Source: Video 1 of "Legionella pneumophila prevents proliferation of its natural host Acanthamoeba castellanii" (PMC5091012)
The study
The authors co-culture the free-living amoeba A. castellanii with the bacterium L. pneumophila and test whether infection affects the amoeba's proliferation, DNA synthesis, shape and adherence, and whether the bacterial Dot/Icm secretion system is involved.

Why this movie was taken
It is the uninfected reference for a companion movie of amoebae given GFP-expressing L. pneumophila. Here A. castellanii strain ATCC 30010 is filmed without bacteria. Single panel, transmitted light in grey; no fluorescent marker is visible in the frames seen. Spinning-disk microscope, x40 objective, 30 °C chamber, 512 × 512 pixels at 0.33 µm per pixel (field about 169 µm wide). The recording ran about 17 h. The methods give one image every 30 s, but the file has only about 341 distinct frames (many duplicated), so the interval between distinct frames is probably nearer 3 min; this is unsure. No clock or scale bar is visible in the frames seen.

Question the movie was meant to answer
How do uninfected amoebae behave over many hours, in movement, shape, attachment and cell number?

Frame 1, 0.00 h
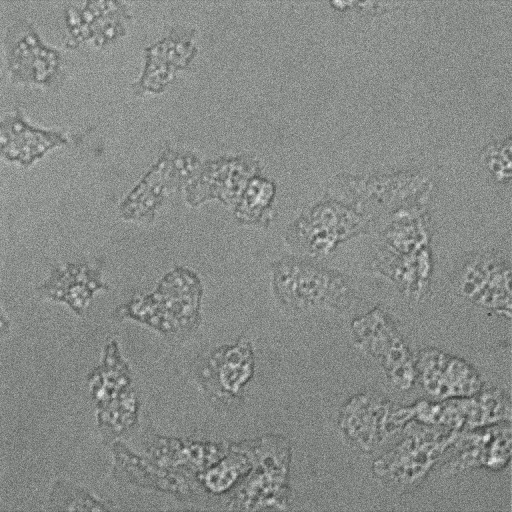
These are Acanthamoeba castellanii trophozoites, the feeding and dividing form of a free-living amoeba. From other work, such a cell crawls by polymerising actin into broad, thin pseudopods and spiny acanthopodia, gripping the substrate beneath, while myosin II contracts and retracts the rear. It feeds by phagocytosis and heavy macropinocytosis, expels water through a contractile vacuole, and divides by binary fission; amoebozoans pinch in two with a contractile actomyosin ring [PMC6881465]. Legionella enters through this same uptake route, then uses Dot/Icm effectors to remodel its vacuole, so this bacterium-free culture sets the baseline for movement, shape, adhesion and cell number.

At the start the population looks healthy and attached. Roughly two dozen amoebae lie spread and low in contrast, as thin cells with little refractive difference from the medium would, and none is clearly a rounded, detached cell or a walled cyst. Several look polarised, with a broad rounded margin opposite a tapered end, probably front and tail, though one frame cannot show direction. Another cell is star-shaped, extending short points on several sides, so it probably has no dominant front. Granules and vesicles pack the cell bodies, consistent with active endocytosis, but no contractile vacuole can be identified with confidence. Some cells touch or overlap, leaving open substrate for migration and growth.

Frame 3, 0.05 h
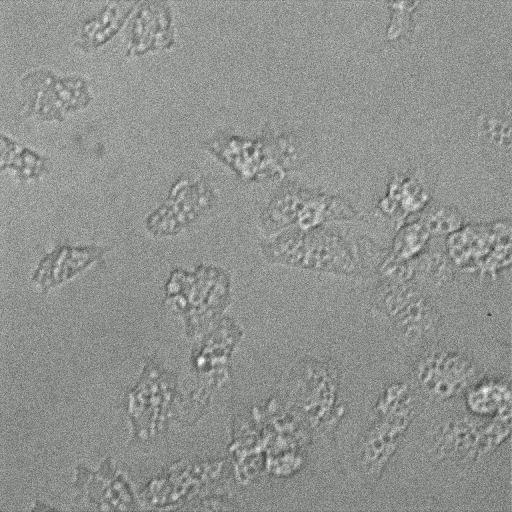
The amoebae are crawling vigorously, and within a few minutes many have shifted by up to about a cell length and changed outline. Neighbours, if matched correctly, went in different directions, so this is real migration rather than a shared shift of the stage. Two relatively isolated cells each moved roughly 10–20 µm, or a few µm per minute if the interval is near 3 min. That fits rapid cycles of actin-driven protrusion, adhesion turnover and probably myosin II-driven rear retraction.

Polarity is equally labile: the star-shaped cell has probably become the wedge with one tapered end nearby, as if one front had won out. Contacts also look temporary, because the crowded lower-right group has loosened into more separate cells. A cell in the group above it now bears short spines along one margin, either acanthopodia or retraction fibres.

One compact, refractile cell near the lower right is thicker than its spread neighbours; it may be partly rounded, but division or detachment is not shown. Cell number is not clearly different.

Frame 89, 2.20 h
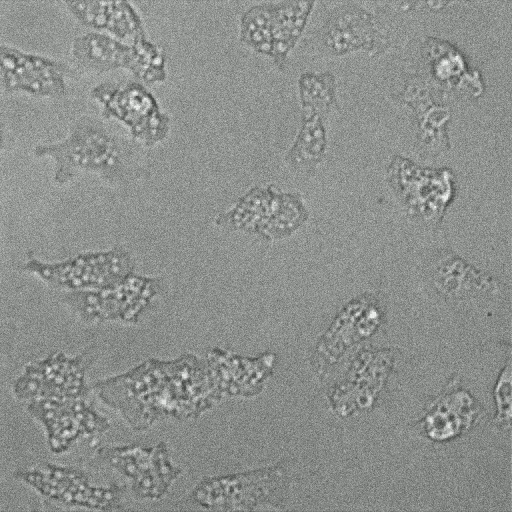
The amoebae have completely reshuffled by crawling, so individual cells can no longer be matched to the start. Neighbours cross in unrelated directions from image to image, typically about 10 µm at a time, so stage drift does not explain it. Occupancy fell from roughly two dozen cells to a dozen or so near 1.5 h, then recovered to around two dozen. Regaining that many in about 45 min is far too fast for binary fission, which takes many hours in other cultures, so most newcomers must have migrated in. Cell number in this small field therefore measures traffic as well as growth.

Groups formed and broke up throughout, supporting the view that contacts are temporary. Most cells remain spread and vesicle-rich, with tapered or branched ends consistent with repeated protrusion and adhesive tail retraction. Around 1.5 h one cell was flattened almost to invisibility. Occasional compact, bright cells appear, but no cysts. A dumbbell-shaped pair of lobes in the upper centre was probably one compact cell about 3 min earlier, so it could be a stretched cell or a division; fission is not demonstrated.

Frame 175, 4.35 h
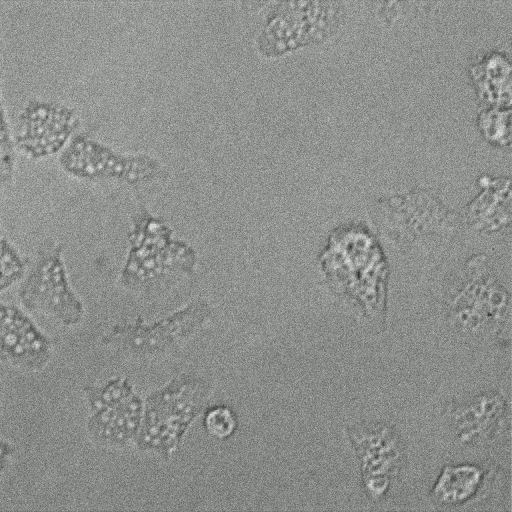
One amoeba has very probably divided here, the first fission recognisable in the movie, while the rest kept migrating. At the left a cell lay as a flat, spiny-edged disc about 27 µm across and stayed within a few µm of one spot until 4.15 h, while its neighbours crawled around it. At 4.20 h two lobes lay in its place, and by 4.25–4.30 h two smaller cells were moving apart there. The surrounding cells are otherwise accounted for, so division fits better than a newcomer, though the crowd above it leaves some doubt. A cell that stops crawling probably turns its cortical actin and myosin from protrusion to cleavage; here it did so while still spread.

Occupancy fell to roughly a dozen around 3 h, then recovered to near twenty, much too quickly for growth alone. A group near the centre right at 2.55 h had scattered by 2.92 h, so contacts still do not hold.

A small, smooth, highly refractile round cell, about 10 µm across, entered at the right border at 3.35 h already round. It has since travelled steadily leftward across the field, by roughly 90 µm in an hour, with no visible pseudopods. It has probably lost most of its adhesion and is rolling or drifting. An hour without cleavage argues against mitotic rounding; early encystment or injury also fit, and no double wall is resolved.

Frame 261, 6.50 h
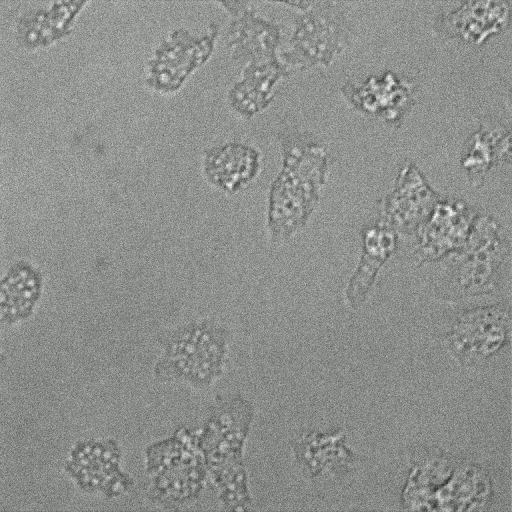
The amoebae keep turning over their positions by individual crawling, with no sustained rise in number. A column of touching cells on the left at 6.15 h had cleared by 6.50 h, leaving bare substrate. Leaving within about 20 min fits crawling at a few µm per minute and shows that these contacts do not hold cells together. Occupancy dipped to roughly 15 and returned to about 20, again mostly traffic. One flat disc near the upper border hardly moved from about 6.15 to 6.35 h, and two faint, flat cells lie side by side at its place now. That resembles the earlier division, but touching neighbours make it only a possibility.

The small round cell kept drifting in the same direction and left across the lower border near 4.8 h, still round. It crossed most of the field in about 90 min without cleaving or respreading, so mitotic rounding is unlikely; encystment and injury remain open.

At 4.70 h a dumbbell-shaped cell had two lobes joined by a narrow waist. It had been one round cell about 3 min earlier, and about 3 min later the number of cells around it was unchanged, so it stretched and pulled back together rather than dividing. At 5.42 h another cell trailed a thin process, probably a still-adherent tail. Now one elongated cell carries two roughly 5 µm ringed bodies behind a flat, vesicle-poor lobe; they are probably large vacuoles, though nuclei cannot be excluded.

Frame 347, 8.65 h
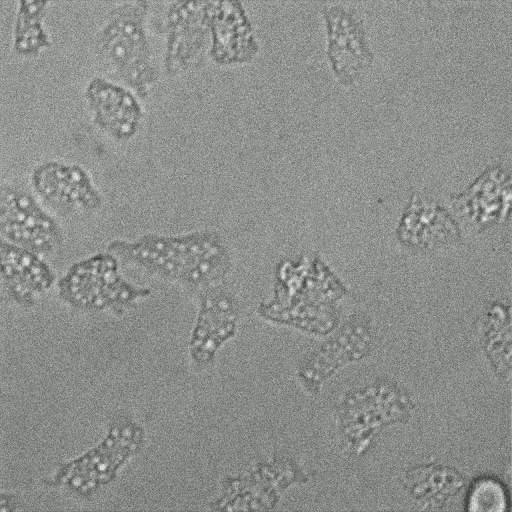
The amoebae remain in a migratory steady state: adhesions form and release quickly, and traffic still hides any growth. A group of about half a dozen cells on the right, absent at 7.58 h, had assembled by 7.92 h and dispersed by 8.30 h, so neighbours come together and part within about 20 min each way. Occupancy now is again near 20.

A smooth, refractile round cell about 13 µm across lies at the lower right edge. It was already round when cut by the right border at 8.60 h, so it most likely drifted or rolled in with little adhesion, rather than forming from the spread amoeba that lay there at 8.30 h. Injury, early encystment and mitotic rounding all fit, but no double wall is resolved; identity with the earlier round cell cannot be shown.

Narrow-waisted cells prove to be reversible stretching. Amoebae drew out into two lobes on a thin neck at 6.95 and 7.80 h, and each was a single compact cell about 3 min later; the neck seen near 7.6 h had also thickened in the next image. Opposed traction at the two ends, followed by release of one, would do this without a cleavage ring. Many spread cells hold discrete round vesicles of about 2–3 µm, probably endocytic vacuoles, though some may be storage droplets.

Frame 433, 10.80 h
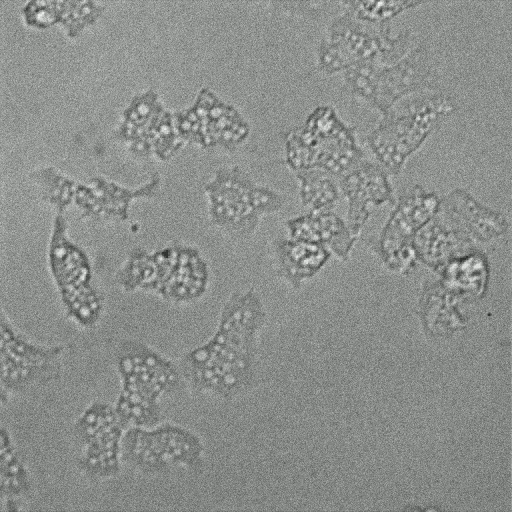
An amoeba has very probably divided within this interval, while migratory exchange built the local crowd to the densest of this interval. The dividing cell, upper right of centre, stopped crawling at about 9.0 h and lay as a broad, flat disc. At 9.25 h it had become two equal lobes joined at a waist, and at 9.30 h two separate cells lay in its place. Unlike stretched cells, which travel and then pull back into one, it held its position first and both halves persisted, so cleavage fits best.

Occupancy fell from about 20 to the mid-teens or fewer by 9.72 h, then rose to more than 25 at 10.45 h and stays near that now. So steep a rise within about 20 min after 10.07 h must be mostly immigration, with division adding little.

The smooth round cell slid along the lower border and left the field by about 8.8 h, still round, so it drifted away rather than respreading here.

At the left, a spindle-shaped amoeba keeps a long thin tail reaching toward a branched neighbour. This is probably delayed rear de-adhesion, with myosin II contraction stretching a still-attached end; it is not evidence of a dividing pair. Dark particles ride on or in several amoebae, which suits surface sticking or phagocytosis, though engulfment was not seen. Round vesicles pack most cells, consistent with continued endocytosis.

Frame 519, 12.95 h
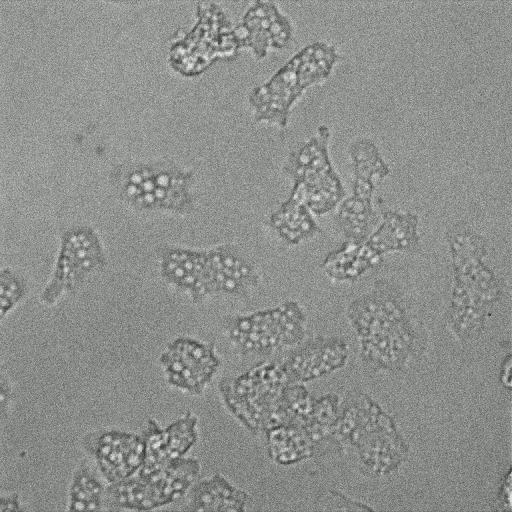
One amoeba has divided, the clearest fission so far because it carried its own marker. This cell, recognisable by a dark particle, had flattened into a broad disc by 11.0 h, and its particle then moved less than about 3 µm until 11.25 h, whereas most amoebae cover about 10 µm in 3 min. At 11.35 h the disc had become two adjoining lobes, by 11.40 h two flat cells, and about 3 min later they crawled apart, one keeping the particle. Neighbouring cells are accounted for, so the second cell was not a newcomer. The amoeba stayed spread throughout, so it cleaved with its adhesions largely in place, and crawling traction may have helped the daughters part.

Elsewhere the migratory steady state continues. The dense group on the right had dispersed by 11.15 h. A column of roughly six to eight cells then assembled by 11.88 h, and a similar cluster lay farther left at 12.22 h before clearing by 12.60 h. Occupancy dipped to about 20 and is now near 25, mostly traffic, with division adding slowly.

A free particle nearby stayed fixed for half an hour, which excludes stage drift over that time, then was gone at 12.22 h, when cells covered its site; they may have hidden it, carried it off or engulfed it. One amoeba now packs several round vesicles, some about 4 µm, behind a vesicle-poor lobe, suggesting large endocytic vacuoles kept out of an actin-rich front.

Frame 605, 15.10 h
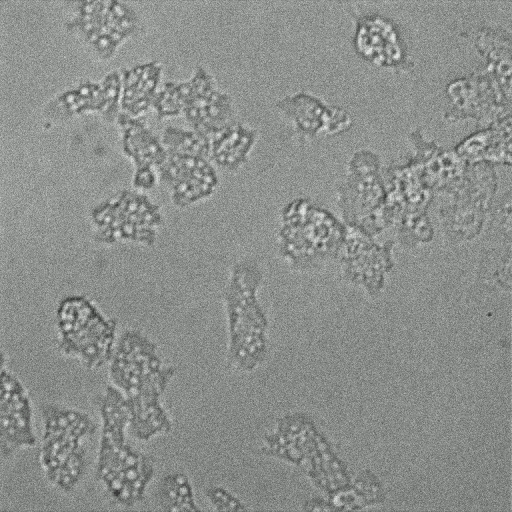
The amoebae keep exchanging neighbours by crawling, but more of them now sit in groups. A branched network of cells on the right at 14.38 h gave way to a column near that edge by 14.75 h, and now to an overlapping mass with very flat lobes. A separate group of about seven or eight assembled at the upper left within roughly 20 min. Crowding and brief contact probably suffice; active aggregation is not shown.

Occupancy dipped to about 20 and is now above 25. These dips have become shallower, from about a dozen early on, through 15, to about 20. With cells seen to divide earlier, that suggests slow growth beneath the traffic, although uneven migration could do the same and no further division was recognised in this interval.

At 14.75 h one amoeba at the left stood thick and out of focus against a neighbour, probably partly lifted or climbing. A compact, dark-rimmed cell about 20 µm away now may be the same cell settling again. No cysts are evident.

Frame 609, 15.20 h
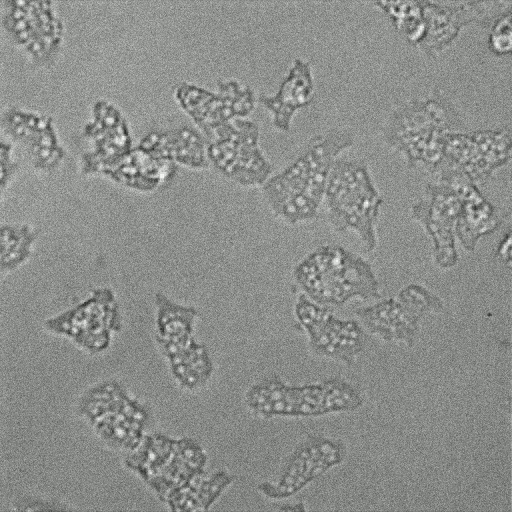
The amoebae are dissolving their groups within about 6 min, so contact still does not hold them together. The overlapping mass on the right has opened into recognisable, mostly paired cells. The upper-left group first tightened and then stretched into a chain while other cells entered at the left edge. Roughly 30 amoebae are now visible, but separation of overlapped cells and immigration explain such a quick rise better than division.

The compact, dark-rimmed cell at the left, if matched correctly, hardly moved but pulled out several corners and is now triangular. This supports renewed adhesion, with contraction probably drawing its edges between anchor points. Near the bottom, a probable single cell lengthened by about 10 µm into a smooth spindle, showing how fast stretching can mimic a pre-division shape. The small knob hanging by a neck from the upper-left group is no longer visible; it was probably a retracted lobe or tail, though overlap could hide it.

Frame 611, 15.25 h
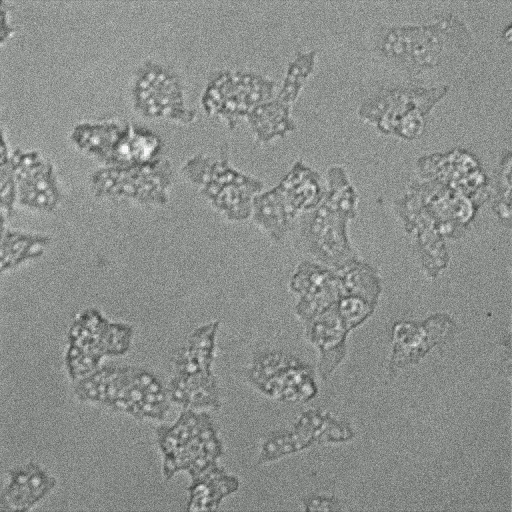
The amoebae are both separating and regrouping within about 3 min, so the dispersal noted just before was local. The upper-left chain has split into smaller sets as its cells crawled apart, while the cells on the right have closed back into an overlapping mass and another tight cluster has formed near the centre. One upper-left amoeba has a strongly refractile patch against its neighbour, so it is probably thick or stacked there.

The triangular amoeba, if matched correctly, has lost its long pointed corner and become C-shaped with a lobe extending to one side. Fast replacement of one protrusion by another suggests local adhesion release plus new actin assembly. An elongated cell nearby probably shortened from about 38 to 23 µm without dividing, again showing that length is poor evidence for fission.

A ringed body roughly 9 µm wide in the central cluster may be a large vacuole, but overlap obscures it. No division is evident.

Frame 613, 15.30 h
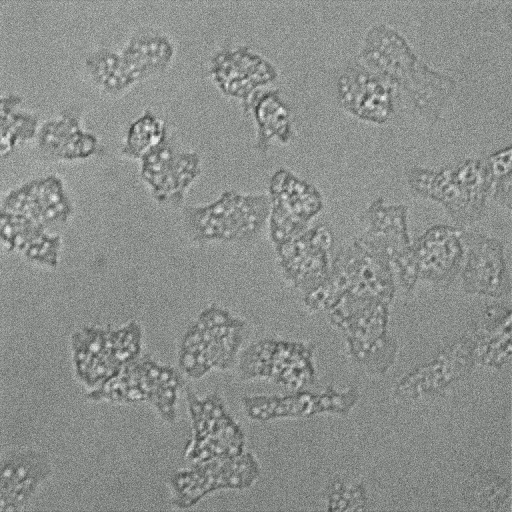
The amoebae keep swapping contacts within about 3 min, and the thick patch in the upper-left set now looks like temporary overlap. The stacked cells have come apart: one is now a compact, dark-rimmed body about 12 µm across touching a flatter neighbour, and its bright area has shrunk to a small spot. It is probably a poorly spread cell with reduced substrate contact. The cell leaving to its left could be either a neighbour pulling free or a newcomer.

On the right, the overlapping mass has opened again into thin, spread cells, while the central cluster has flattened. Its large ringed body is no longer recognisable; a contractile vacuole could have emptied, but overlap or a focus change could also hide it. The C-shaped amoeba has probably filled its notch with new protrusion. Near the bottom, a bent cell has straightened into a spindle about 36 µm long without dividing, probably under tension between adhesions. Cell number is not clearly different.

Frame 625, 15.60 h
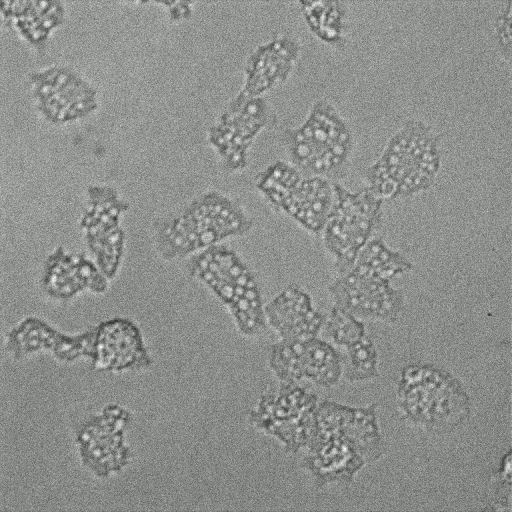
The amoebae are cycling between thick, poorly spread and flat, adherent states within minutes, alongside continued neighbour exchange. At the lower right a refractile body about 16 µm across stood out within a group at 15.55 h; one granular cell has now spread into a broad disc almost on its site. If matched correctly, it re-adhered within about 3 min without cleaving, so compactness alone is poor evidence of mitotic rounding.

On the left, the lower pair was swallowed into a crowd of about six by 15.40 h, which came apart by 15.50 h. One member then trailed a long tail, probably retracted by 15.55 h. Now a domed, dark-rimmed amoeba adjoins a thin-necked neighbour. It resembles fission, but two cells already lay there, so the neck is more likely a still-adherent process being stretched as one crawls off.

Near the centre, a vesicle-packed amoeba has probably slid from overlap to edge contact. Occupancy remains near 30, with no demonstrated division.

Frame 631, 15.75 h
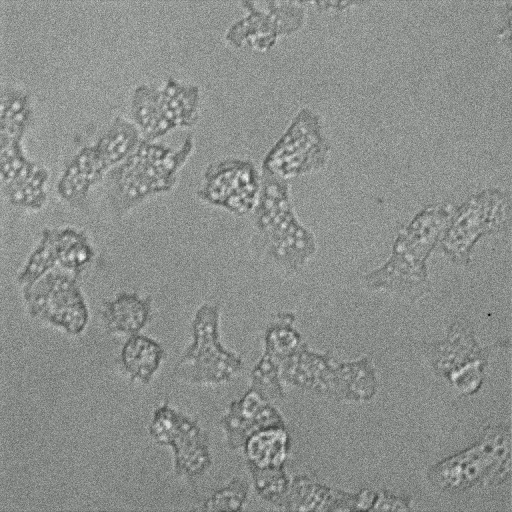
Another amoeba has divided, this time from a domed rather than a flat cell. The dark-rimmed cell at the left, about 17 µm across, stayed put and was still single, slightly elongated, at 15.65 h. About 3 min later two equal, smooth bodies of roughly 12 µm lay in its place, joined end to end at a deep pinch along that long axis, and together they cover about the same area as the original. Its thin-necked neighbour is still separately recognisable, so the extra body is not that cell.

The daughters now touch only at a narrow point. One has flattened and sprouted short spines all round, probably rebuilding acanthopodia and adhesions, while the other stays more compact. This suggests that an actomyosin ring pinched a poorly spread cell within a few minutes, and that renewed crawling traction is now helping the daughters part. In Dictyostelium, traction or outside pulling completes the final cut [PMC6881465].

The dome at 15.60 h was therefore probably a mitotically rounded cell, whereas earlier dividing cells stayed flat, so full rounding is not required. What they share is that each stopped crawling before it split. Elsewhere contacts still form and break, so field occupancy remains a poor measure of growth.

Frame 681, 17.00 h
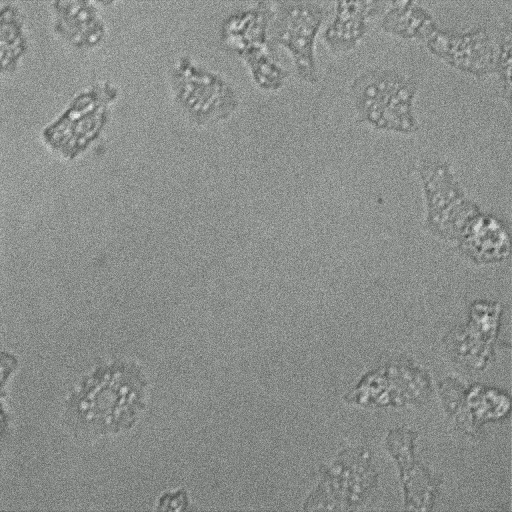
The amoebae remain motile, attached and in open exchange with the surrounding population to the end. The two daughters had both flattened into broad, spiny cells by 15.80 h, facing each other across a narrow gap where the mother had lain, so their difference in spreading lasted only minutes. About 3 min later they were narrower, side by side and apparently moving again, after which they could not be told from their neighbours. Division therefore interrupts crawling only briefly.

The centre emptied as cells crawled away: scattered cells still occupied it at 16.57 h, one curved cell was left at 16.80 h, and none remains now. Undirected migration at a few µm per minute could clear this space in under half an hour, so repulsion or detachment need not be invoked. Occupancy has fallen from near 30 to about 20, no more than at the start, so although individual cells divide, net growth of the population remains unproven here.

At the lower left, a well-spread amoeba holds a ring of vesicles around a clear centre about 8 µm wide, probably the nucleus or a contractile vacuole, inside a thin, vesicle-poor fringe that is probably actin-rich. No cysts are evident, so after 17 h the uninfected baseline is labile adhesion, rapid shape change, vigorous crawling and occasional binary fission.

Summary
Acanthamoeba trophozoites crawl by extending actin-driven protrusions, gripping the substrate and pulling in the rear, probably with myosin II; this machinery is known from other work, not labelled here. At 0.00 h about two dozen flat, granular amoebae were attached, and isolated cells typically moved about 10 µm between images throughout, in unrelated directions. Cells became polarised, branched, spindle-shaped or compact, and narrow-waisted cells (4.70, 6.95, 7.80 h) pulled back into one within about 3 min. Groups assembled and dispersed within about 20 min. Occupancy fell to about a dozen around 1.5 and 3 h, exceeded 25 at 10.45 h, neared 30 around 15.2–15.6 h and returned to about 20 at 17.00 h, mostly through migration. At least four cells very probably divided, at about 4.20, 9.25, 11.35 and 15.70 h. Each stopped crawling, split into two similar halves within minutes, and the daughters moved apart or spread again. The first three divided as flat discs; the last was domed. Smooth round cells, probably poorly attached, drifted through at 3.35–4.8 h and 8.6–8.8 h without dividing. No cysts were evident.

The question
The movie answers most of this. Uninfected amoebae crawl at roughly 3–4 µm per minute net, if frames are about 3 min apart, and remodel continually from 0.00 to 17.00 h; another study reports about 7 µm per minute over one minute for unstimulated trophozoites [PMC13029602]. Attachment is reasonably clear: most cells are spread throughout, although adhesion strength was not measured and thick, refractile states occur. Proliferation is shown for single cells, best at 11.35 h, where a particle marked the mother, and at 15.70 h, where a deep pinch is seen. Its rate is not resolved: cells cross the borders of a 169 µm field, about 20 remain at the end against two dozen at the start, and further divisions could be hidden in crowds. This movie alone shows no effect of infection.

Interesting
First, dividing cells stop crawling. The 11.35 h mother hardly moved for about 15–20 min, where neighbours cover some 10 µm in 3 min. Mitosis may redirect actin and myosin from protrusion to the cortex and cleavage ring. Confidence is good for the pause, low for its cause; a nuclear marker with LifeAct would time it against mitosis.

Second, three of the four dividing cells stayed flat, while one was domed. Cleavage may need loss of polarity rather than loss of adhesion, or crowding may set the shape. Confidence is moderate, with only four cases; interference reflection microscopy of many divisions would test it. At 15.75 h one daughter was flatter than the other, but both were spread about 3 min later, so lasting asymmetry is not supported.

Third, vesicles sit behind clear lobes at 6.50 and 12.95 h, and inside a clear fringe at 17.00 h. A dense actin network may exclude organelles from protrusions. The exclusion is fairly certain, its cause only probable; LifeAct imaging with an Arp2/3 inhibitor would test it.

